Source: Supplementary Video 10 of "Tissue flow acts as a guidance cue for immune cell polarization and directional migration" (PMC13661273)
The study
The authors culture pieces of Xenopus laevis embryo containing the anterior ventral blood island (aVBI), the source of embryonic myeloid (EM) cells, the first immune cells of the embryo. They film the EM cells and test which cues influence their migration.

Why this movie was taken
It is one of several tests of chemical attractants. CSF1 (M-CSF) is a major macrophage chemoattractant. Left panel: control explant. Right panel: explant treated with an antibody against the CSF1 receptor (label "Anti-CSF1R antibody"). Explants were dissected from stage-18 embryos and plated on fibronectin, with an ectoderm layer on top and the mesoderm containing EM precursors at the centre. Green should be fluorescent dextran injected into the two C1 blastomeres to label EM cells and their precursors (the caption does not state the label); grey is transmitted light. The printed clock runs from 0 to 1200 min over 241 frames, about 5 min apart. Scale bar 100 µm.

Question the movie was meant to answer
Does the anti-CSF1 receptor antibody change how EM cells move in the explant, in speed or in directional persistence, compared with control?

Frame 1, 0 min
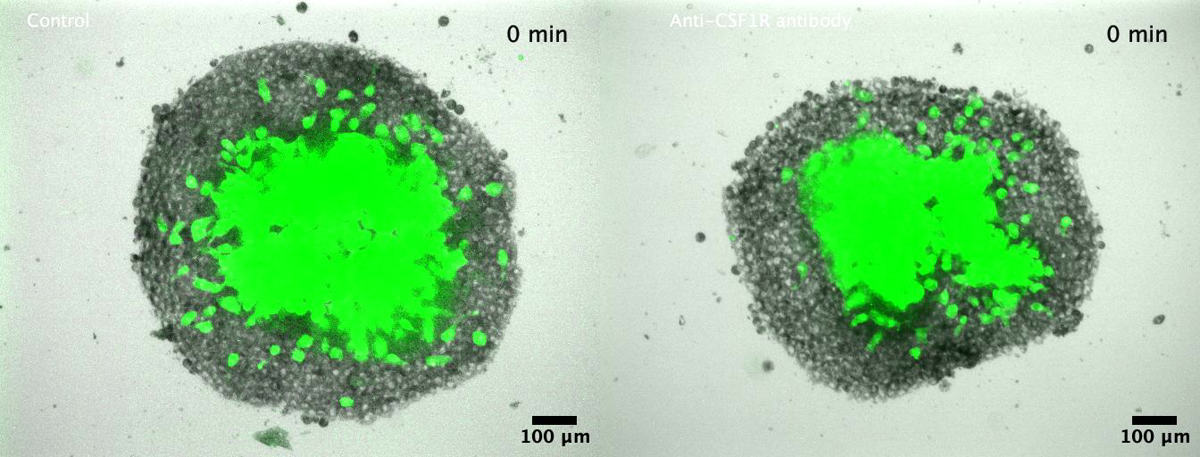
Embryonic myeloid (EM) cells, the embryo's first immune cells, arise in the mesoderm of the anterior ventral blood island. In the intact embryo they leave it and spread individually through the tissues before circulation begins. Each explant keeps that source under an ectoderm layer on fibronectin. The dextran, presumably injected into the C1 blastomeres, marks descent rather than myeloid identity, so the packed centre may also hold other mesoderm.

In macrophages, CSF1 binding to CSF1R activates PI3K and Rac signalling, driving actin protrusion, chemotaxis and survival. If EM cells steer or speed up by this route, a blocking antibody should reduce their persistence or speed; if not, they should disperse as in control.

Both explants have already begun to release cells, or had some dislodged during dissection. Dozens of separate labelled cells lie around each cohesive mass, a few near the explant edge. Many control cells are rounded, but some are elongated or tapered, as expected of polarised, crawling cells, though one frame cannot show movement. The mass is too bright to resolve its cells. The antibody-treated explant starts with a smaller, notched mass and fewer single cells on one flank, so any later difference in spread must be judged against this unequal start.

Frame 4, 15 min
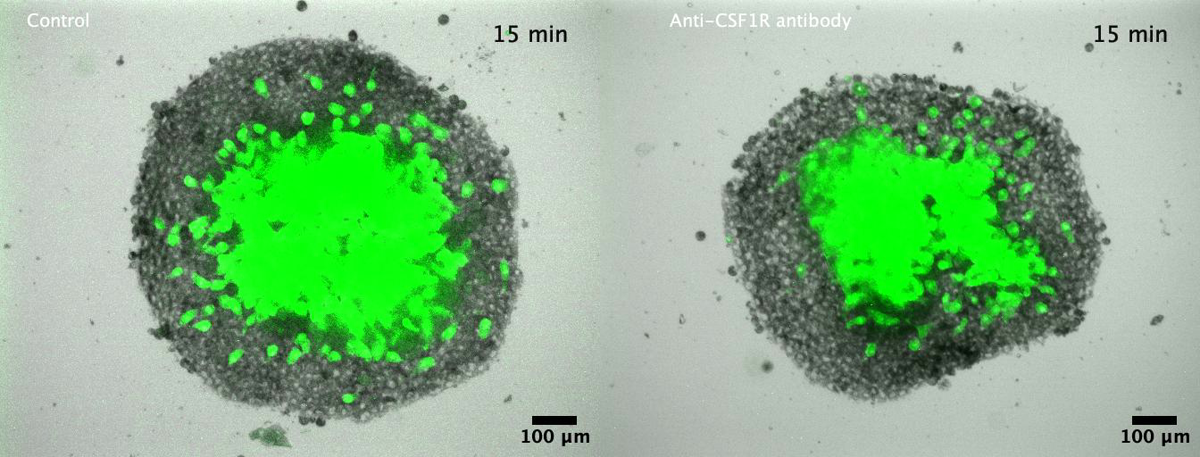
The labelled cells are active but have barely dispersed: over 15 minutes single cells in both explants shift by less than about one cell diameter, with no shared direction. In the control, several change outline, some elongated cells becoming rounder, as expected when actin protrusions extend and retract without a stable front. Its mass keeps its overall extent while small gaps between cells close in one place and open in another, suggesting that neighbours are shuffling and loosening contacts.

In the antibody-treated explant, the cleft between the two lobes widens and the smaller lobe's margin breaks into more distinguishable cells. Loosening adhesion or cells pulling outward on fibronectin could do this. Some of the thinning, especially at the larger lobe's upper margin, may be fading or refocusing in so saturated an image.

Cell activity and loosening therefore persist with the antibody present. This neither shows that CSF1R is blocked nor tests persistence, which needs longer tracks.

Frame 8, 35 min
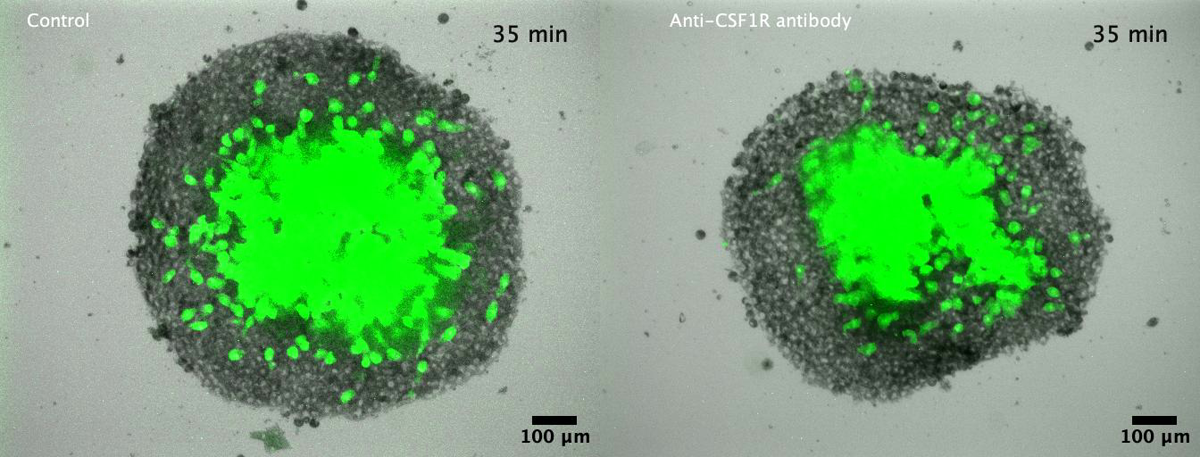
Some EM cells in the control are now polarising, and a few are starting to travel, although dispersal is still slight. One labelled cell near the explant rim elongates and moves by more than its own length in 20 minutes, along the rim rather than straight outward. Another near the opposite edge stretches into a thin process. Sustained Rac-driven protrusion at one end with contraction at the rear is the probable basis. Most neighbours shift less than a cell diameter or only change shape, so activity is uneven between cells.

At the control mass margin, cells stand out increasingly as separate tapered projections, while internal gaps reshape, as expected if contacts are loosening.

With the antibody, a cell on the sparse flank also elongates, and cells separate along the lower lobe margins. The cleft stops widening and narrows slightly in places, so its earlier opening was not steady separation of the lobes. Polarised shapes therefore still form in antibody, but speed and persistence cannot yet be compared.

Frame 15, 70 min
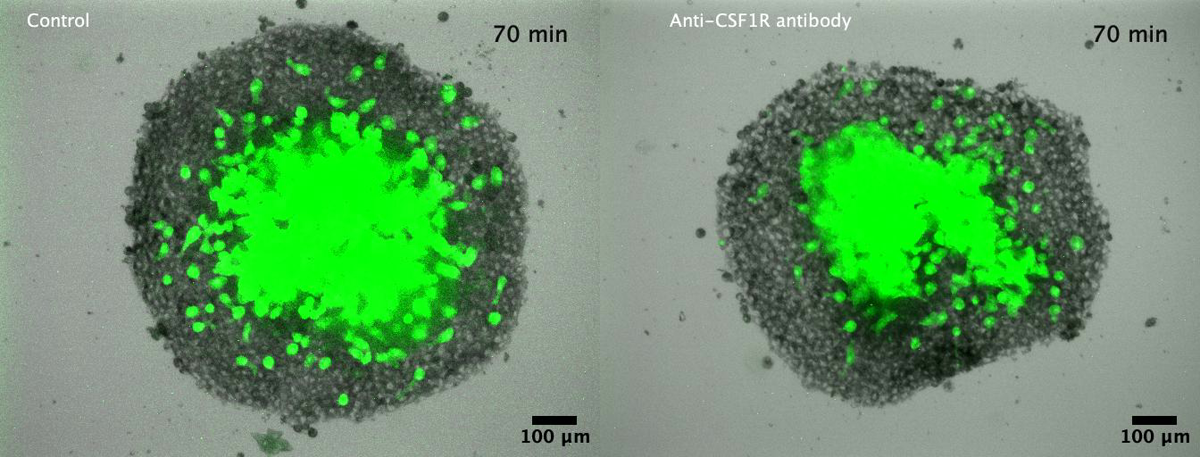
Some EM cells now migrate rather than merely changing shape, while most neighbours stay within about a cell diameter of where they were. In the control, two cells in contact near the upper flank separate within about 10 minutes. One heads for the rim, covering roughly 75 µm, with its fastest stretch between 50 and 60 min, then nearly stops at the edge. Its elongated partner moves outward more steadily and rounds up. Separation after touching could reflect contact inhibition of locomotion, though chance divergence or an outward cue would look the same. A neighbour extends a thin process with little body movement, and a cell on the mass margin elongates and detaches, so release from the source continues.

With antibody, the elongated cell on the sparse flank travels about 40 µm outward, and others separate from the smaller lobe, while the gap in the upper cleft closes. Directed-looking steps therefore remain possible in antibody. A few cells cannot establish equal speed or persistence, and this window does not show how fully the receptor is blocked.

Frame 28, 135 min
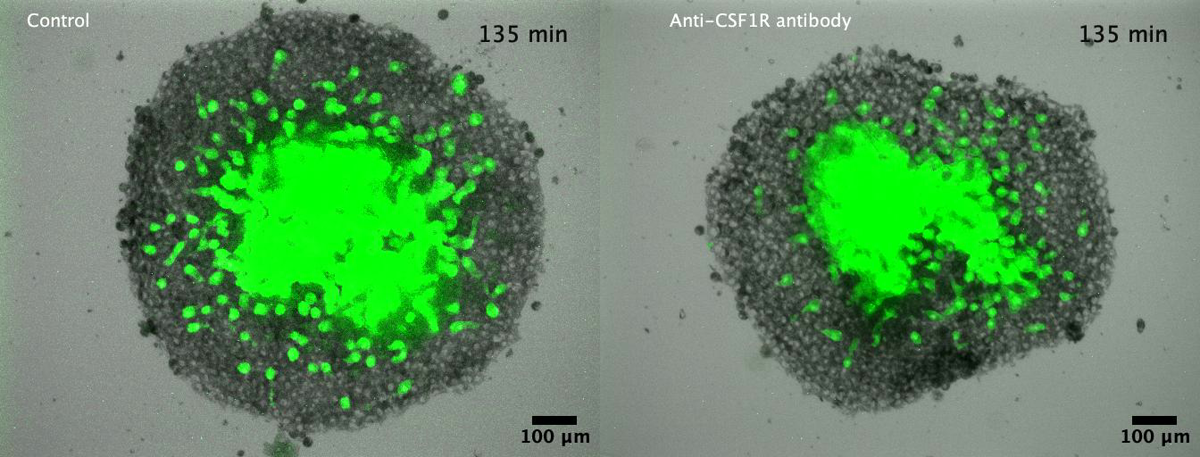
EM cells keep leaving the source in both explants, mostly as short, uneven steps. At the control's upper margin, cells that abutted the mass now form a loose band of individuals, as expected if contacts are released cell by cell; the mass edge behind them is smoother. On one flank a cell sends a long thin process toward the rim from about 90 min while its body barely advances. Another leaves the margin, lines up behind two outer cells by 100 min, then drops back from them. Contact repulsion could explain this, but so could random reversal, and it argues against uniformly persistent outward travel.

With antibody, the smaller lobe breaks into more separate cells, and several near the cleft elongate. Loosening and release therefore continue, though cell numbers differed from the start.

Both explants also widen, the control rim advancing roughly 30 µm on one side, probably as ectoderm spreads on fibronectin. This may carry EM cells outward, so small radial shifts are not proof of active migration.

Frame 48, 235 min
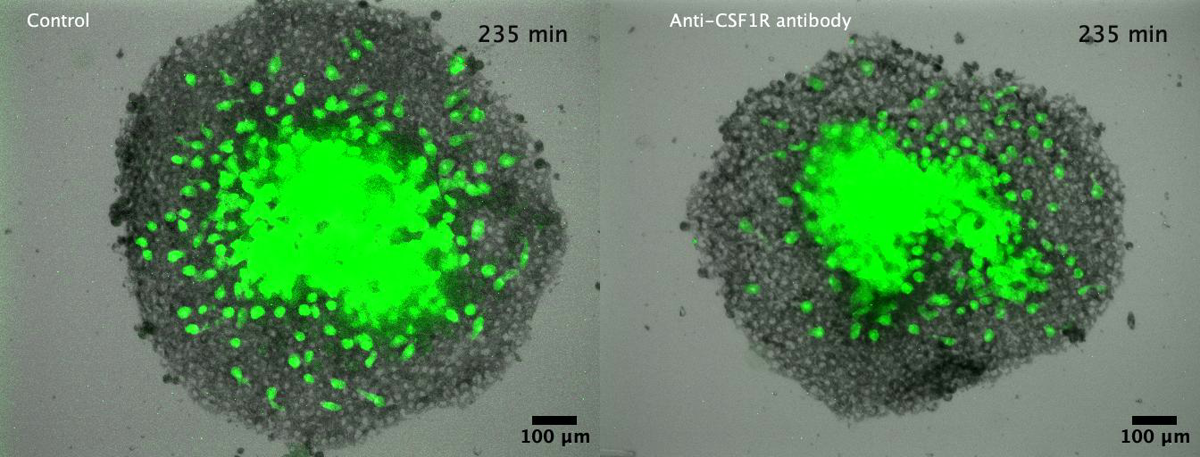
EM cells in the control now show a mix of travelling, stretching and pausing. Two outer cells on one flank shift little until about 170 min. One of them then advances nearly 60 µm by 225 min, sending a thin process ahead. Most of that path runs around the explant, parallel to the rim, with only about 30 µm outward, and the cell ends still roughly 90 µm inside the edge. A second cell stretches behind it by 235 min. The border is therefore probably not guiding this pair by contact; persistent polarity in a direction set by chance, or by neighbours behind it, would give the same path. Nearby, a cell stretched beside the mass withdraws its process by about 185 min, spreads and barely moves, as expected if a protrusion loses its adhesions before the body advances.

The control mass keeps releasing marginal cells while its internal gap closes, so local loosening and repacking coexist.

With antibody, both lobes develop looser, more cellular margins, and separate cells persist below them, so release continues. Many outer cells there look rounded, but small size and dim dextran limit comparison. Both explants keep spreading, so net outward displacement still overstates active crawling.

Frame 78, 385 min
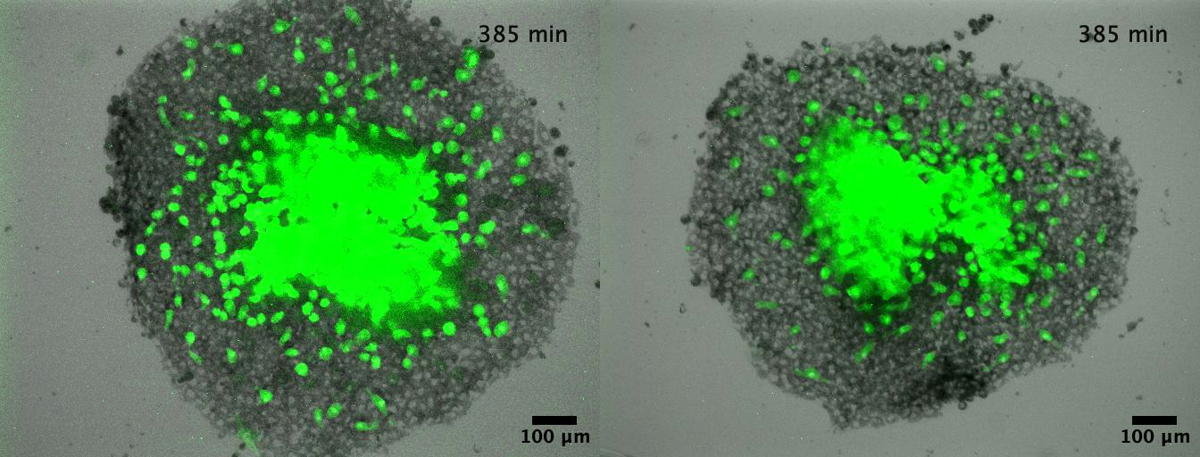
EM cells now disperse more widely in both explants, and at a similar pace: the number of separate labelled cells around each source rises by about 30% between 235 and 385 min. With antibody, the compact outer end of the smaller lobe loosens from about 285 min, and by 385 min separate cells occupy the tissue between it and the rim. Many are elongated, so the roundness noted earlier was not a lasting state. Continued release and spacing show that CSF1R antibody does not abolish dispersal, though receptor block is unverified.

In the control, outer cells near the upper flank stretch, several roughly radially, around 310-335 min, and one extends a long process. At 385 min some cells there still carry thin processes while others are compact. Across each explant only about a tenth to a third of isolated cells are clearly elongated at any moment, so cells probably cycle between protrusion and retraction out of step with one another. Along one side, marginal cells separate into a loose column by 310 min, while gaps inside the mass open by 360 min and then largely close, so repacking continues.

Mutual repulsion could space the released cells, but random crawling and continued ectoderm spreading would also thin them out.

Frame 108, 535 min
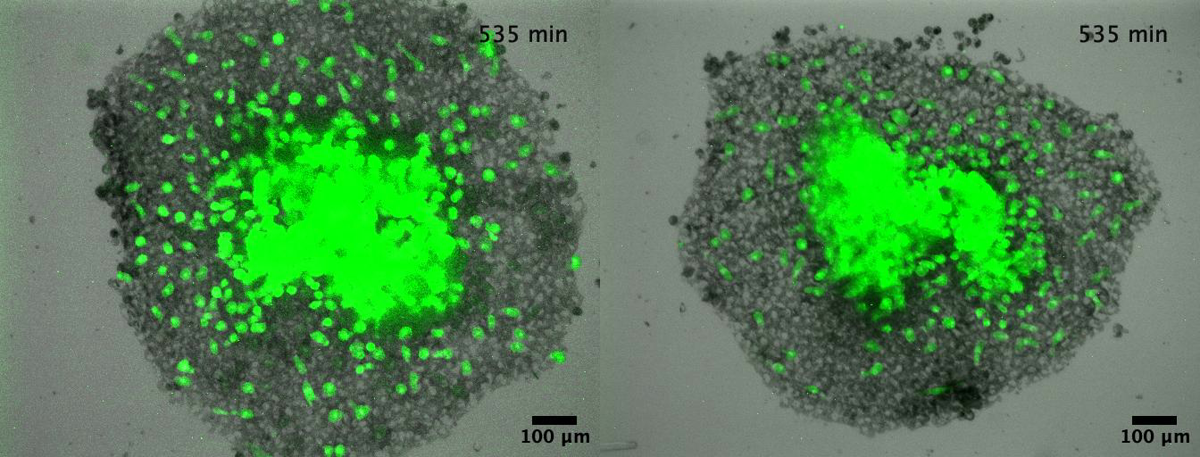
The EM cell source keeps loosening, but release and regrouping now run side by side in both explants. In the control, cells at one upper corner of the mass separate from about 435 min, leaving a dim, porous region of individuals by 535 min. A cleft that enters from the opposite margin by 410 min stays open for over two hours and becomes an enclosed, branching gap, so here neighbours part more lastingly than in earlier transient openings. Separate labelled cells reach the rim on the sparse flank by 535 min, and some outer cells remain elongated.

With antibody, more separate cells surround the bridge between the lobes, yet the smaller lobe's core looks more compact at 510-535 min. Its breakup was therefore not one-way, though refocusing could contribute. Elongated cells appear near its rim around 485 min, so polarised shapes persist. That rim advances roughly 50 µm into a point, probably by ectoderm spreading, which again inflates outward displacement. Neither speed nor persistence differs clearly by eye.

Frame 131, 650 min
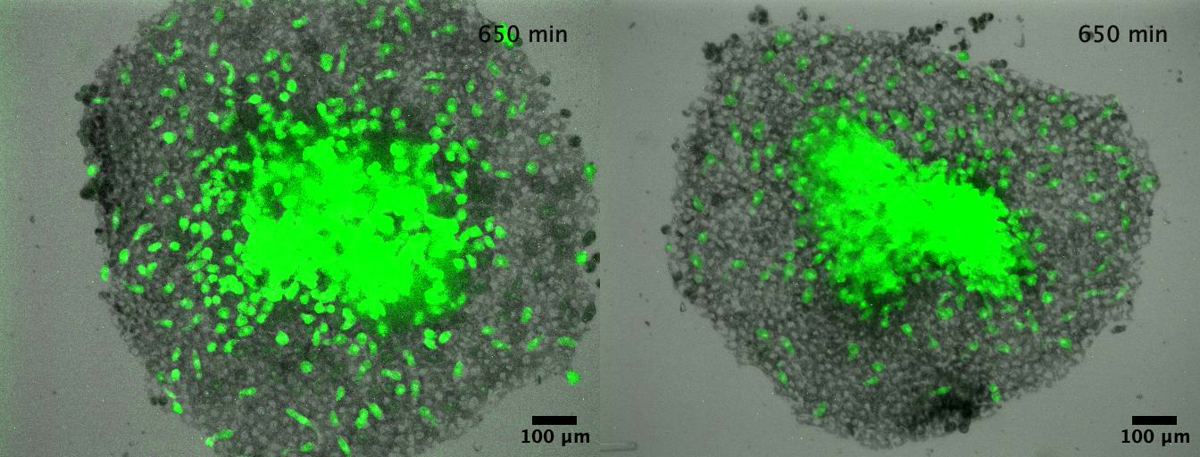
The two sources now behave differently: the control mass mainly sheds cells, while the antibody-treated lobes join. In the control, cells separate along the upper margin, most visibly by 630-650 min, filling the sparse zone beyond it. Others loosen along the lower margin, and the number of separate cells rises by nearly a quarter. About a quarter to a third of isolated cells are elongated throughout, in no common rhythm, so protrusion and retraction continue cell by cell. The internal gap is bridged by cells by 575 min, shrinks to one opening by 610 min, then branches again. Its persistence therefore reflects continual rearrangement rather than lasting separation.

With antibody, the bridge thickens and the cleft largely fills by 610-630 min, with fewer distinct cells around it; the count of separate cells rises only slightly. Regained adhesion or inward crawling could do this, as could cells overlapping in depth. The joined mass still has a ragged margin at 650 min, and elongated single cells persist near the rim. Because the lobes began unequal, this regrouping cannot be assigned to CSF1R loss, and it says little about single-cell speed or persistence.

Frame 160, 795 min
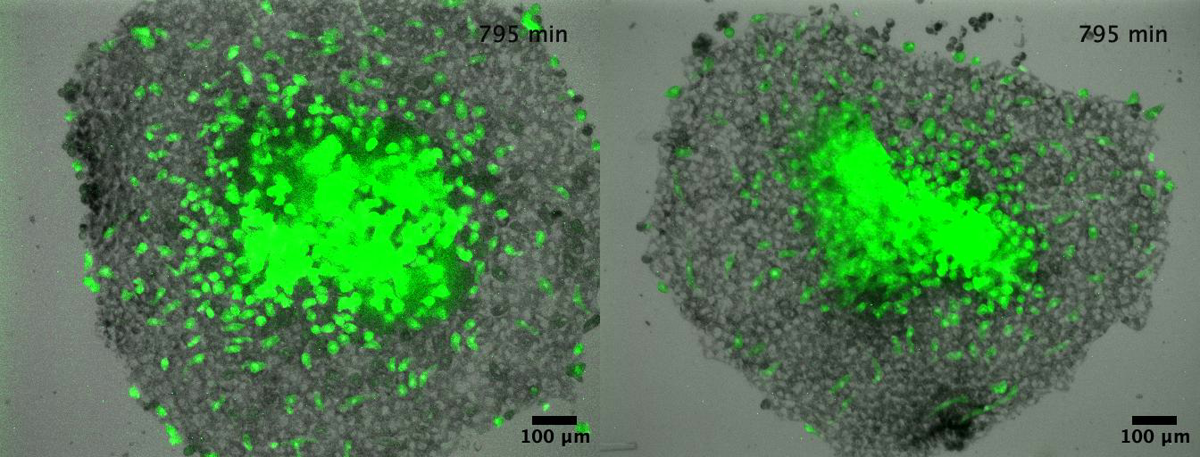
The EM cell source now loosens throughout in the control, and shedding resumes with antibody. The control's internal gap is almost closed at 700 min, but from 720 min many small gaps open across the mass, joining into a branching network by 745-795 min. Neighbours therefore lose contacts deep inside as well as at the margin, probably through weakened adhesion and renewed crawling, though thinning of the pile as cells spread out would also expose gaps.

With antibody, the joined lobes start to fray: separate, mostly compact cells accumulate beyond the filled cleft from about 700 min and surround much of that margin by 795 min. The regrouping seen at 650 min was thus temporary, weakening the contrast I drew between explants.

Labelled cells also gather along both rims, so long-range dispersal continues with antibody. Most probably pause at the free edge, which will lower apparent speed and persistence in both. The edge is not a strict stop: at a corner of the antibody explant, one rim cell elongates outward from about 775 min and by 795 min projects well past the ectoderm onto the bare substrate, with a tapered front as expected of active crawling.

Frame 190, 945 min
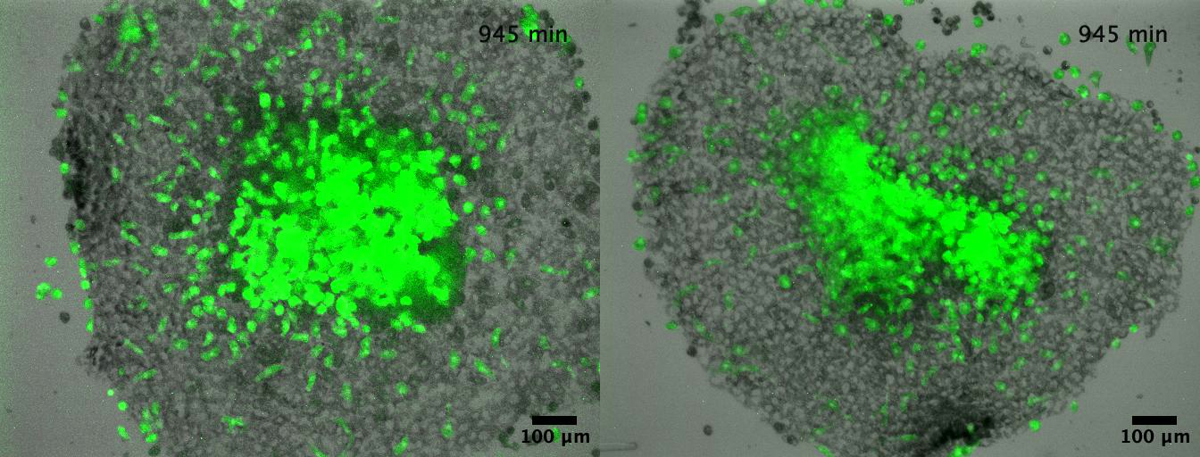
Labelled EM-lineage cells now leave the ectoderm altogether in both explants. With antibody, the cell that was already projecting past the corner is clear of the sheet by about 805 min and stretches to nearly 100 µm long by 870 min; several others, mostly compact, are outside by 945 min. In the control, a first cell separates from one flank at about 815 min, two lie some 40-75 µm beyond the rim by 895 min, and a loose group of four reaches up to about 95 µm out by 945 min. The elongated shape and steady outward progress suggest integrin-based crawling on fibronectin, though some rounded cells could be loosely attached or shed.

In the control source, the branching gaps partly close by 820-845 min, then cells separate along the lower margin and one lower corner, while elongated cells appear above. With antibody, the bridge between lobes thins and the smaller lobe frays, so regrouping has largely reversed. CSF1R antibody therefore prevents neither release nor exit. Speeds also look alike at this stage, averaging about 0.65 µm/min in both between 650 and 945 min, slightly higher with antibody.

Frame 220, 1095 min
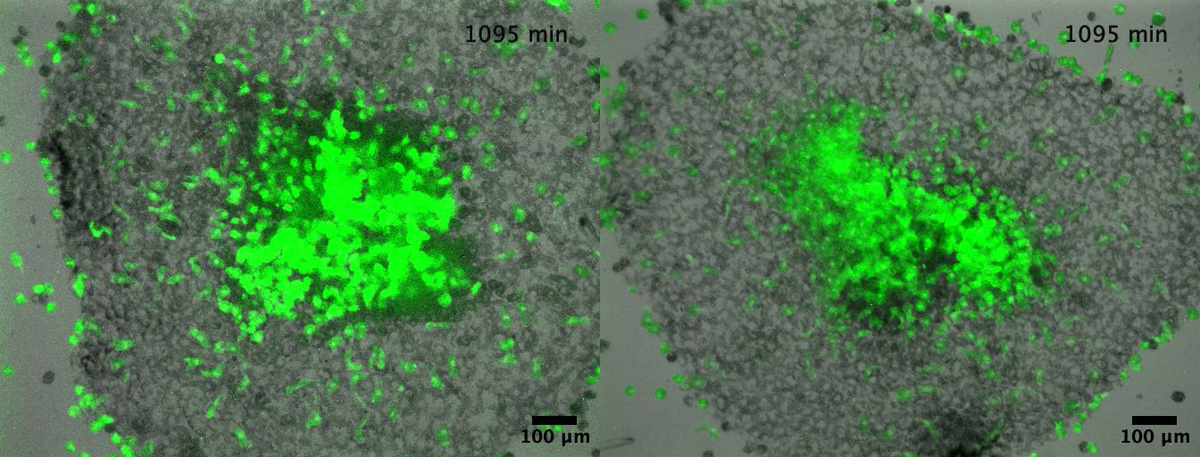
The EM cell source keeps coming apart in both explants, with no sign that the antibody halts it. In the control, the upper flank thins into separate cells from about 995 min, leaving a narrower cohesive core by 1045 min. Gaps then branch through the lower mass by 1070-1095 min. Neighbours there still touch in strands, so contact loss is probably piecemeal. Between the source and one rim, several cells become bent or irregular by 1070-1095 min, and others below extend thin processes, suggesting protrusion in competing directions rather than one stable front.

With antibody, the smaller lobe's compact core opens into distinguishable cells and the larger lobe's becomes less dense, although fading or refocusing may contribute.

Control cells outside the ectoderm spread further apart, and at 1045 min two of them are elongated, one about 130 µm beyond the rim, so cells there remain polarised and probably still crawl without ectoderm above them. Beyond the antibody explant, the ectoderm fills its rim notch between about 995 and 1045 min, and many labelled cells now line that edge; it probably caught up with some exited cells, so position relative to the rim poorly measures migration.

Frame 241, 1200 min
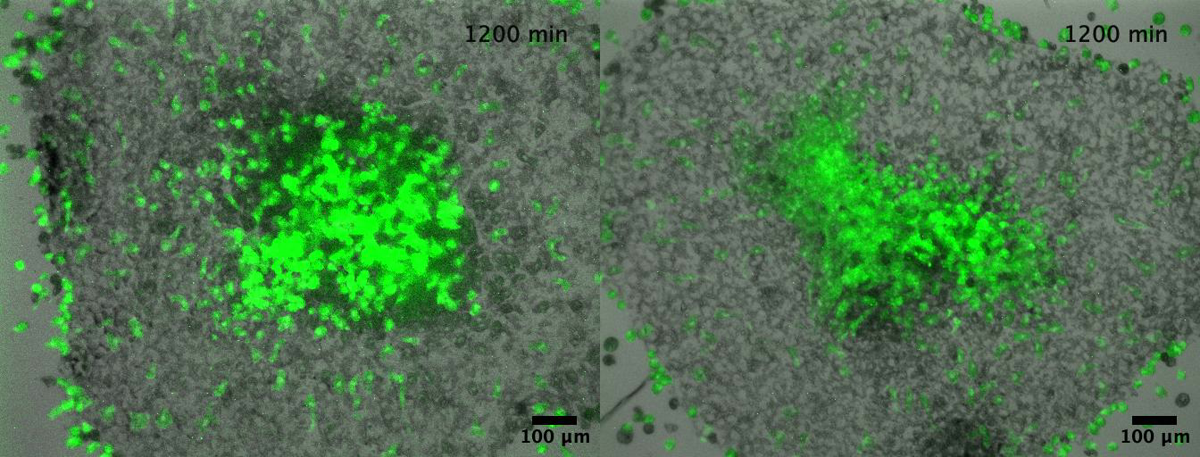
The EM cell source ends the movie still coming apart in both explants. In the control, the upper core that was cohesive at 1095 min loosens steadily and breaks into small clusters and single cells by 1200 min; the sharpest thinning, after 1165 min, coincides with a fall in label signal in both explants, so fading exaggerates it. A cleft cuts off one lower corner by 1150 min, then cells partly bridge it again, so contacts are still lost and remade, as expected if weakly adherent cells keep crawling among each other. Between source and rim, some cells extend long processes at 1165 min, but most there look compact by 1200 min, again suggesting cycles of protrusion and retraction.

With antibody, the lobe that was still dense opens into distinguishable cells by about 1130 min; the other turns diffuse, partly perhaps through defocus. Labelled cells still line its rim. The control ectoderm advances about 40-50 µm and probably overtakes some exited cells there too.

The antibody prevents neither release, polarisation nor dispersal. This suggests CSF1R signalling is dispensable for these steps, if the antibody blocks the *Xenopus* receptor; mutual repulsion remains a candidate driver. Tracked cells also move at similar speeds late on, about 0.8 µm/min in the control and 0.7 with antibody after 945 min, but dim labels make late tracks the least reliable, and one explant of each kind cannot establish equality.

